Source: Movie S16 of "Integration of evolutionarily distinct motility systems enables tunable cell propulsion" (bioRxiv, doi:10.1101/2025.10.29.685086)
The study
M. xanthus is a rod-shaped predatory bacterium with two surface motility systems: A-motility (gliding, by the Agl-Glt machinery, which forms focal-adhesion-like sites) and S-motility (twitching, by type IV pili). The authors image and track single cells and mutants to ask how the two systems are used within one cell, and how extracellular calcium affects them.

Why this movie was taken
It shows the A-motility machinery in cells without pili (A+S-, ΔpilA). The scaffold protein AglZ is tagged with YFP (greyscale, TIRF, 488 nm excitation, showing signal close to the surface); clusters that stay fixed relative to the substrate are taken as focal adhesions. Six panels show CaCl₂ at 0, 0.4 and 0.7 mM (top) and 0.9, 2 and 4 mM (bottom), in chitosan-coated microfluidic channels. Printed clock 0 to 996 s; 250 frames, so about 4 s apart. No scale bar. Whether all panels show the same cells is not stated.

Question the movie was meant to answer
Does extracellular calcium affect the number and behaviour of AglZ-YFP clusters in cells lacking pili, and if so, how?

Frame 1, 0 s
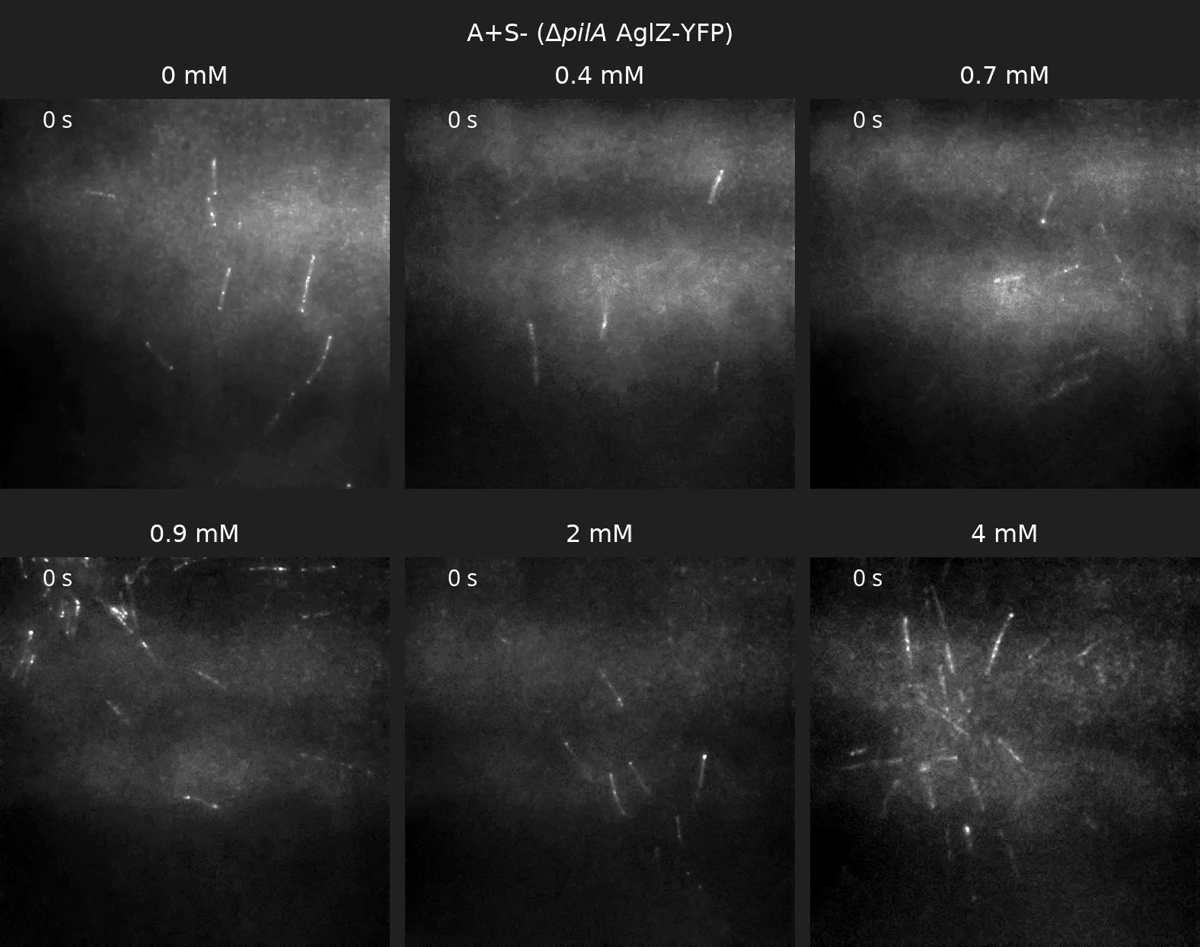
These Myxococcus xanthus cells lack PilA, the pilin of type IV pili, so gliding by the Agl-Glt machinery is the only motility system left to them. In earlier work, the GTPase MglA recruits the cytoplasmic scaffold AglZ at the leading pole, where it assembles with the proton-driven AglRQS motor and the envelope-spanning Glt proteins. Motors carry these complexes rearward within the cell. Where a complex grips the substrate through outer-membrane adhesins such as CglB, it stays put while the cell advances past it, then comes apart near the lagging pole. Calcium could act from outside, perhaps on adhesin grip, and so change how many adhesions form, how long they last or whether they move the cell.

At the start, AglZ is already clustered at every calcium level. Without added calcium, several cells carry AglZ-YFP foci at the poles and along the body, so calcium is not strictly needed for clustering. Single cells at 0.4 and 2 mM show diffuse signal with polar or a few internal foci, while the 4 mM cells are crowded into a radiating group. Cell density and uneven background differ, so brightness and counts cannot be compared directly, and one frame cannot tell anchored clusters from moving ones.

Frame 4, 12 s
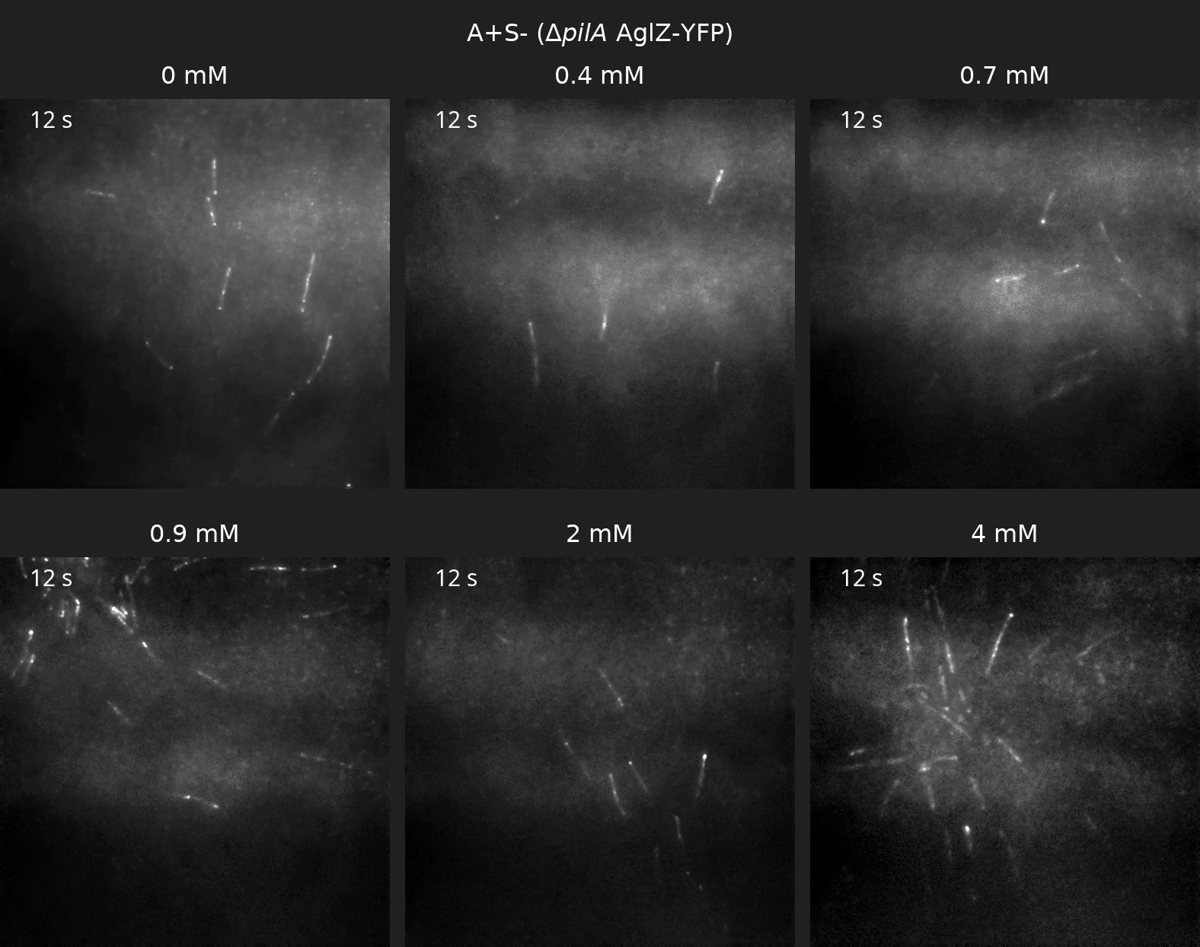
Over these 12 s, no cell clearly glides at any calcium level, and the AglZ clusters hold their pattern. Without added calcium, the foci at the poles and along the cell bodies keep their places while the cells themselves stay put. The radiating cells at 4 mM also keep their arrangement.

That stability is not yet proof of adhesion. In a stationary cell, a focus fixed to the substrate and one simply held within the cell look identical; the test comes when the cell body advances past a fixed focus. M. xanthus typically glides at a few micrometres per minute, so 12 s would carry a cell only about a tenth of its length, and slow gliding could be missed. AglZ scaffolds could be assembled here without productive force, or the cells could be pausing; this interval cannot separate these. The diffuse haze dims slightly, probably by photobleaching, so it does not indicate loss of AglZ from clusters.

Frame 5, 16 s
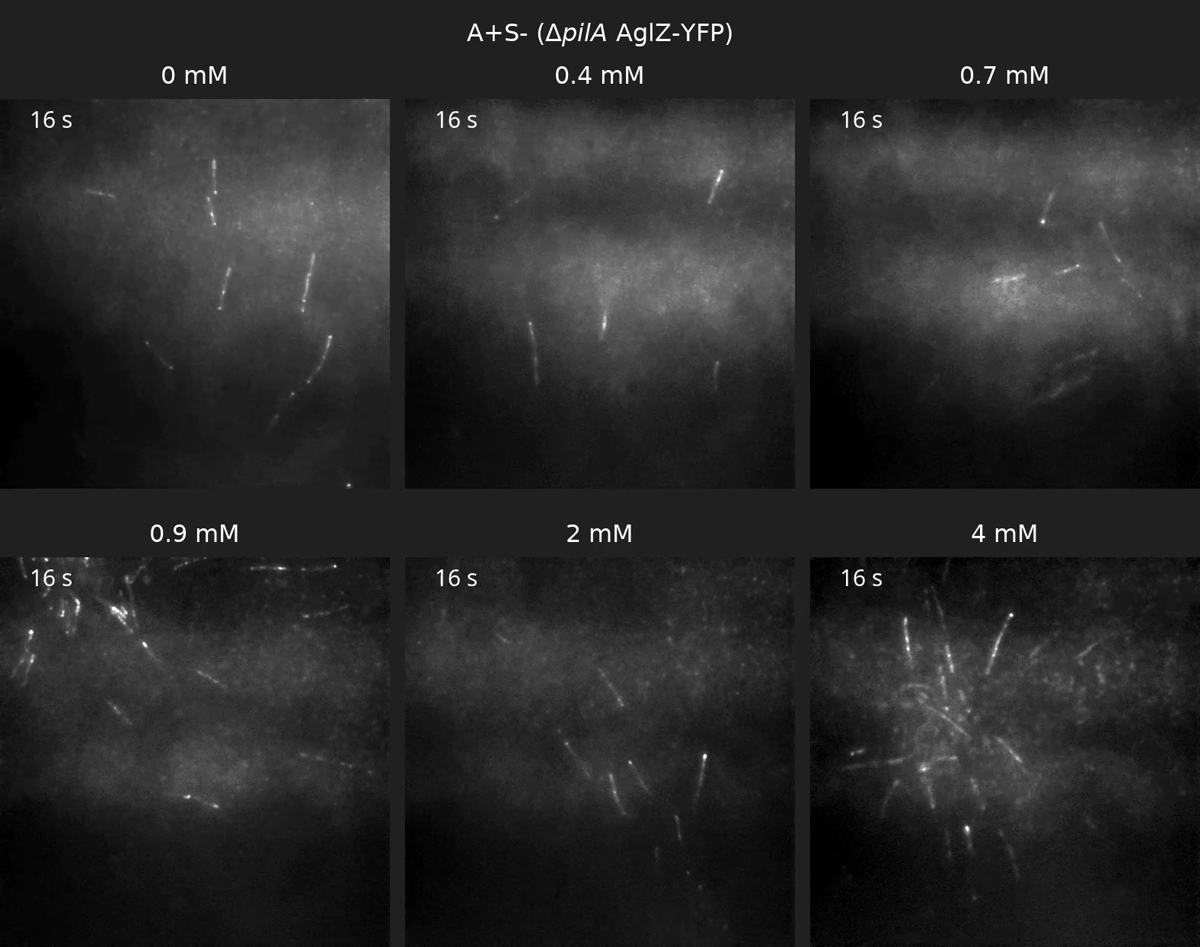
The AglZ scaffolds hold their places over these 4 s, and no cell clearly glides at any calcium level. At 0.7 mM, one cell keeps a single strong AglZ-YFP focus at one pole while the rest of its body stays faint. In earlier work, such a polar store usually marks the leading pole, where MglA-GTP recruits AglZ and new complexes assemble, so this cell may be polarized but not using its motors productively. Without movement, its leading end is only a guess.

Neighbouring cells at 0.7 mM also keep their internal foci. One focus near a cell end looks weaker, and the far end of another cell becomes harder to see, but both changes are within frame-to-frame flicker and do not show adhesion disassembly. Most visible clusters therefore outlast this 4 s step, which still says nothing about whether they grip the substrate or how calcium affects them.

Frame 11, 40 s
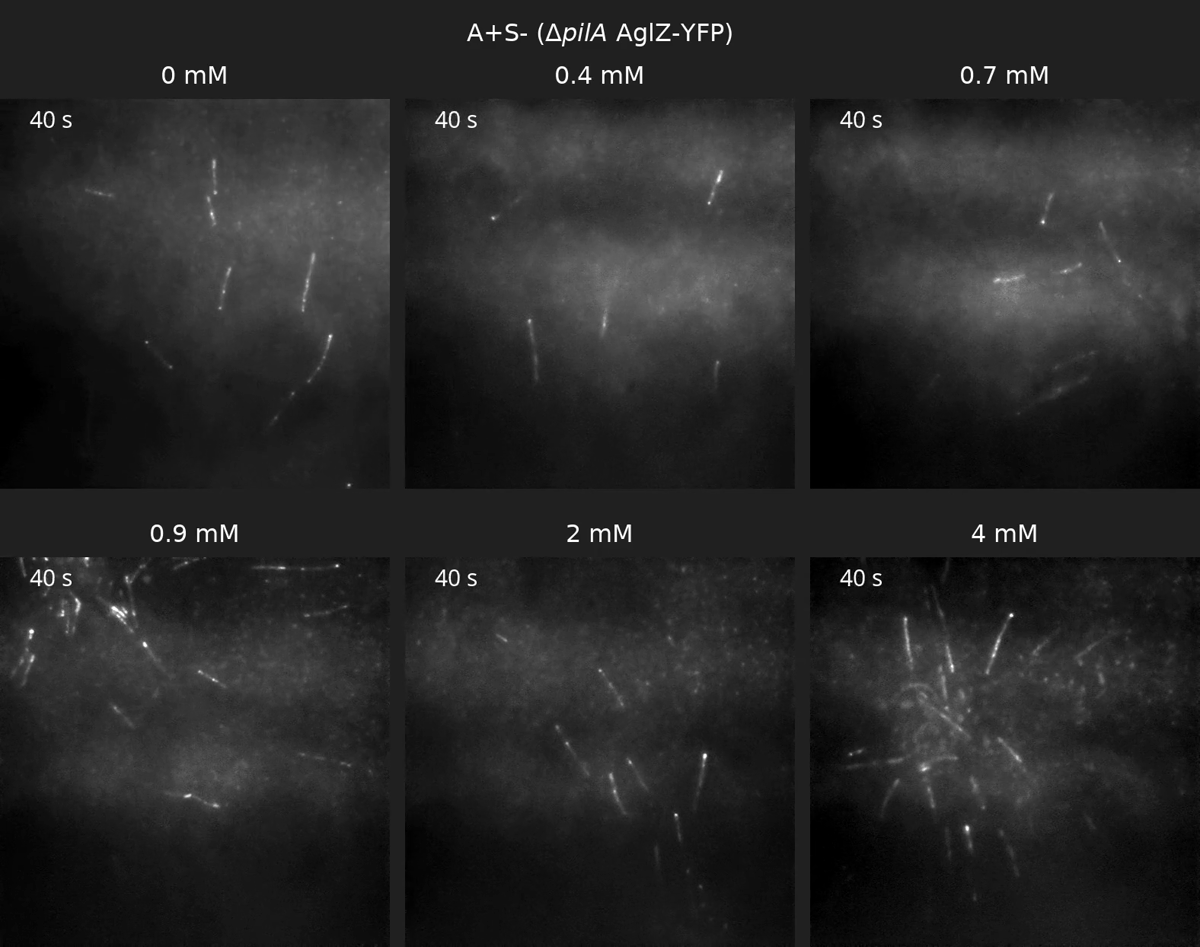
The first signs of gliding appear in a few cells given calcium, while the cells without it largely keep their positions and AglZ foci. At 2 mM, one cell's front inches roughly a tenth of its length beyond a focus that stays in place, and its rear end follows, as expected if Agl-Glt motors push the body past a gripping complex. At 0.9 mM, a short rod likewise shifts both ends the same way by about a tenth of its length.

Another 0.9 mM cell becomes visible beyond a strong, fixed AglZ-YFP focus, but its other end has not moved. Because these rods cannot stretch like this, that end has probably settled into the thin TIRF layer or emerged from the haze, so the extension does not show gliding, although the fixed focus is a candidate adhesion.

At 0.4 mM, a polar focus strengthens by 28 s and stays strong, through either AglZ recruitment or closer surface contact. The 4 mM group largely holds its arrangement, so no calcium trend is established yet.

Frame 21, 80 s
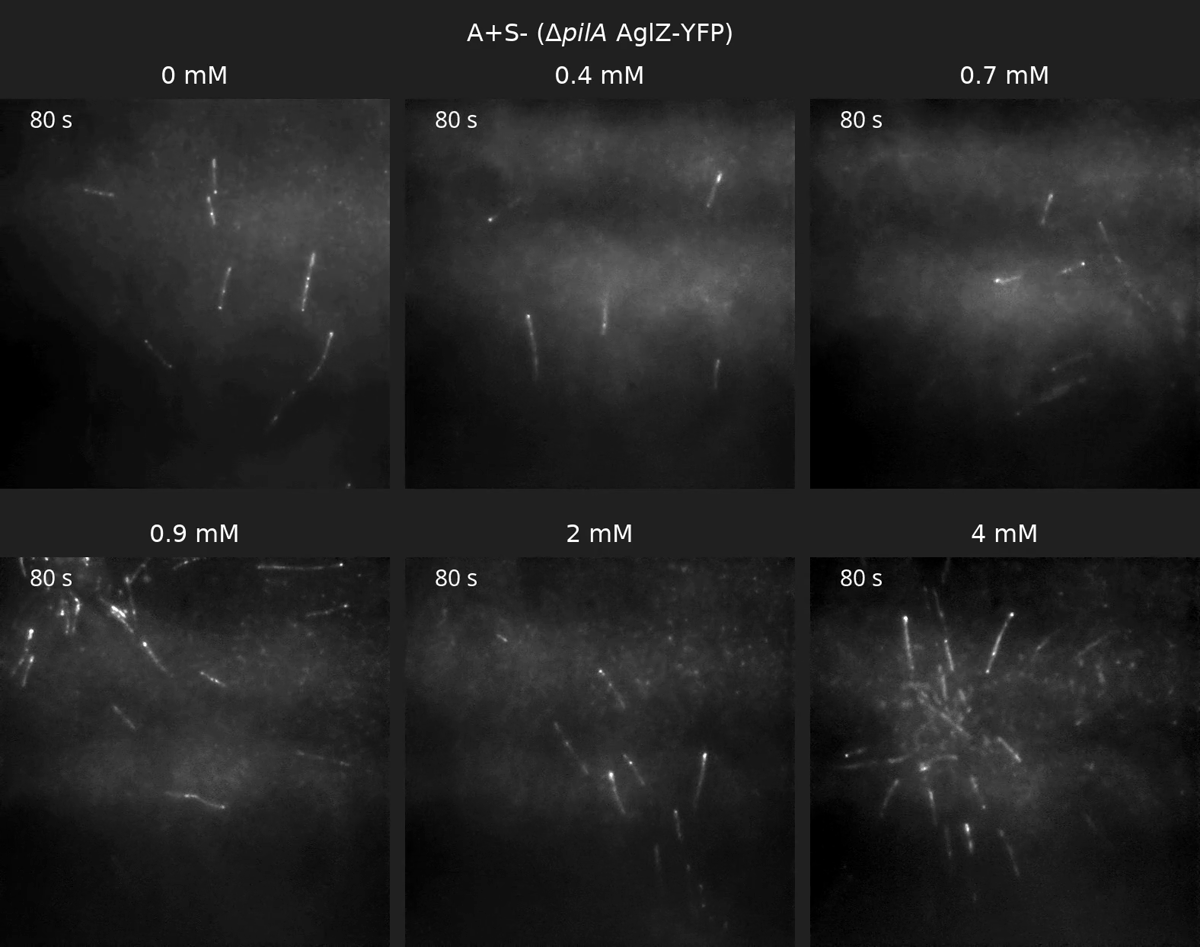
Slow gliding is now under way at several calcium levels while AglZ redistributes. At 0.9 mM, two rods shift both ends the same way by about a tenth of their lengths in 40 s, which settling onto the surface would not produce. In the cell with the candidate adhesion, the opposite, bright pole advances by a similar fraction while the focus keeps its place, dimmer by over a third but still distinct. That end is therefore the front, the focus lies toward the rear, and it remains a likely adhesion.

One rod at 0.7 mM creeps by about an eighth of its length, and two cells at 0.4 mM creep outward with their bright poles leading. At 2 mM, a cell gathers elongated AglZ-YFP signal into a strong focus near its front, probably by local recruitment, as its body begins to creep.

At 0.7 mM, the strong polar store noted earlier fades while its cell stays in place and the opposite pole ends brighter. This could be early polarity switching, but disassembly or tilting out of the TIRF layer fits as well. Without calcium, a mid-body focus sharpens in one almost immobile cell, so AglZ can cluster there without visible propulsion. No calcium trend is established.

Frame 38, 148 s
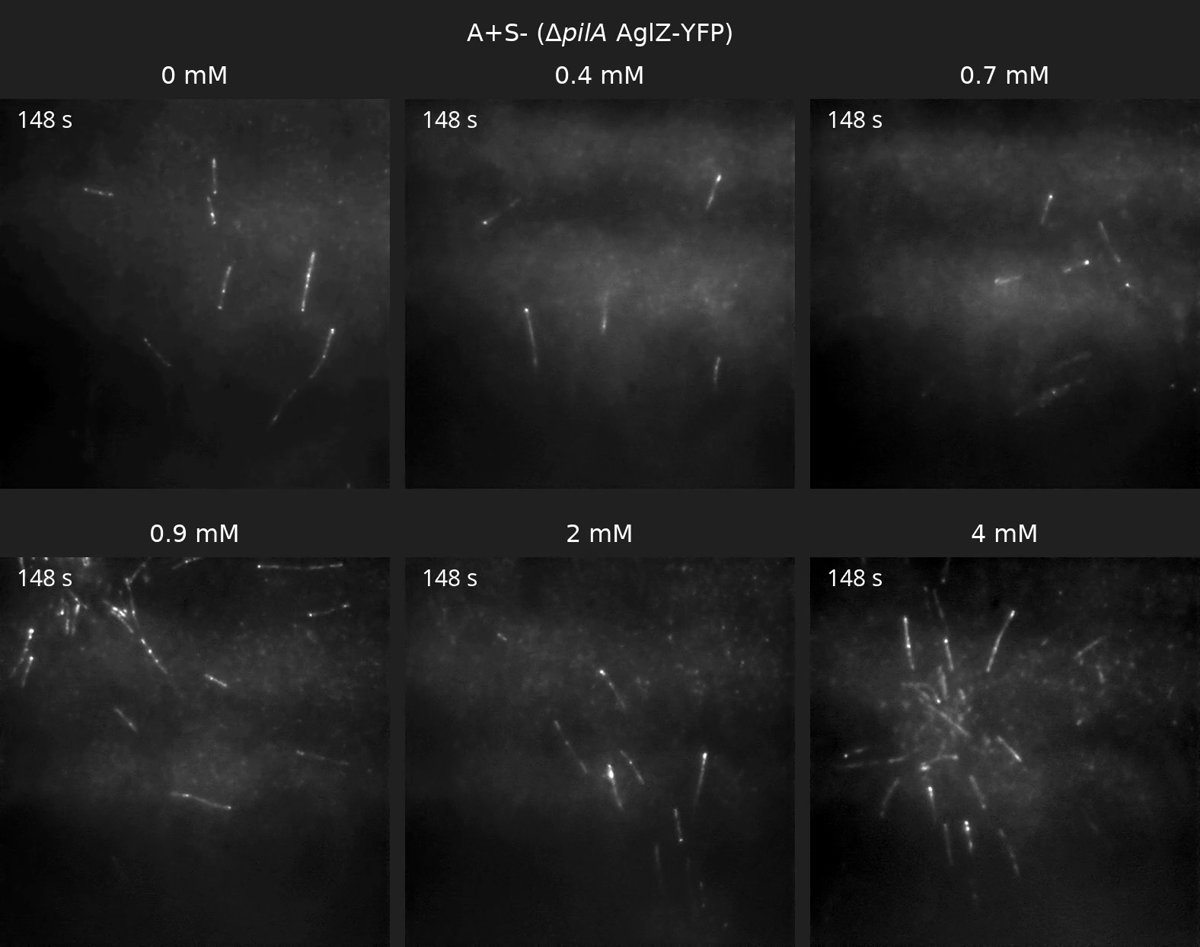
AglZ-driven gliding is slow and now visible with and without added calcium. At 0.9 mM, both ends of the cell with the candidate adhesion shift along its axis by roughly a tenth of a cell length in 68 s while the focus stays fixed and keeps its intensity, as an anchored complex should. The leading focus of the short rod there also stops advancing with the cell from about 100 s, perhaps as it engages the substrate. Two cells at 0.4 mM keep creeping outward, bright pole first, and one rod at 0.7 mM advances in the same way.

Without calcium, most cells hold several foci and barely move, but one cell creeps bright pole first by nearly a tenth of its length. With M. xanthus cells usually several micrometres long, all this is well below typical gliding speed, perhaps because adhesions slip or few engage at once.

Elsewhere AglZ reorganizes with little travel. Some outer cells of the 4 mM group gain body foci, and one resolves two strong clusters, probably through local assembly, although closer surface contact could contribute. At 0.7 mM, a compact focus appears along a previously diffuse rod or chain. These few cells do not establish a dose trend.

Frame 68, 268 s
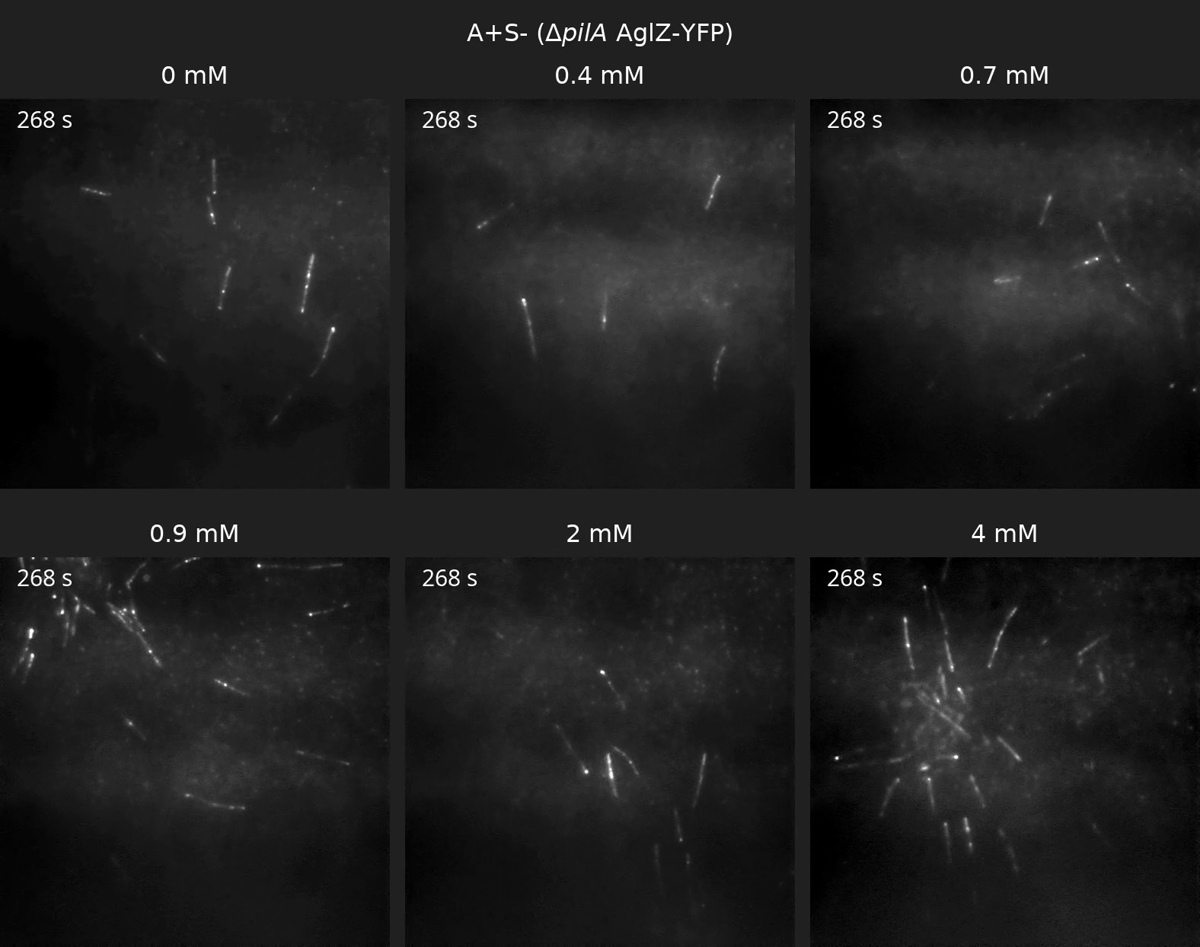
Fixed-focus gliding is now clear at several calcium levels. At 0.9 mM, a short-looking cell advances past a strong AglZ focus that begins near its front and stays fixed to the substrate; by 268 s a substantial length of body extends beyond it and the rear has moved forward. This fits an anchored Agl-Glt complex pushing the body ahead. At 2 mM, the cell with the strong focus near its front moves about a quarter of its length past it in 120 s, and at 0.7 mM one leaves a fixed focus behind its advancing bright front. A longer 0.9 mM rod glides about a quarter of its length while a neighbour stays put, so drift is an unlikely cause.

Another 2 mM cell reorganizes its polarity: around 200–240 s its body and old front lose AglZ while a strong focus assembles at the opposite pole. In earlier work, clusters disperse and reassemble at the new leading pole at reversal (PMC2907295). The cell has not yet moved that way.

A strong polar focus in a stationary 2 mM cell disperses around 200 s, and several 4 mM foci weaken while one outer cell inches outward. Two cells without calcium creep by roughly an eighth to a sixth of their lengths, so weak propulsion needs none added.

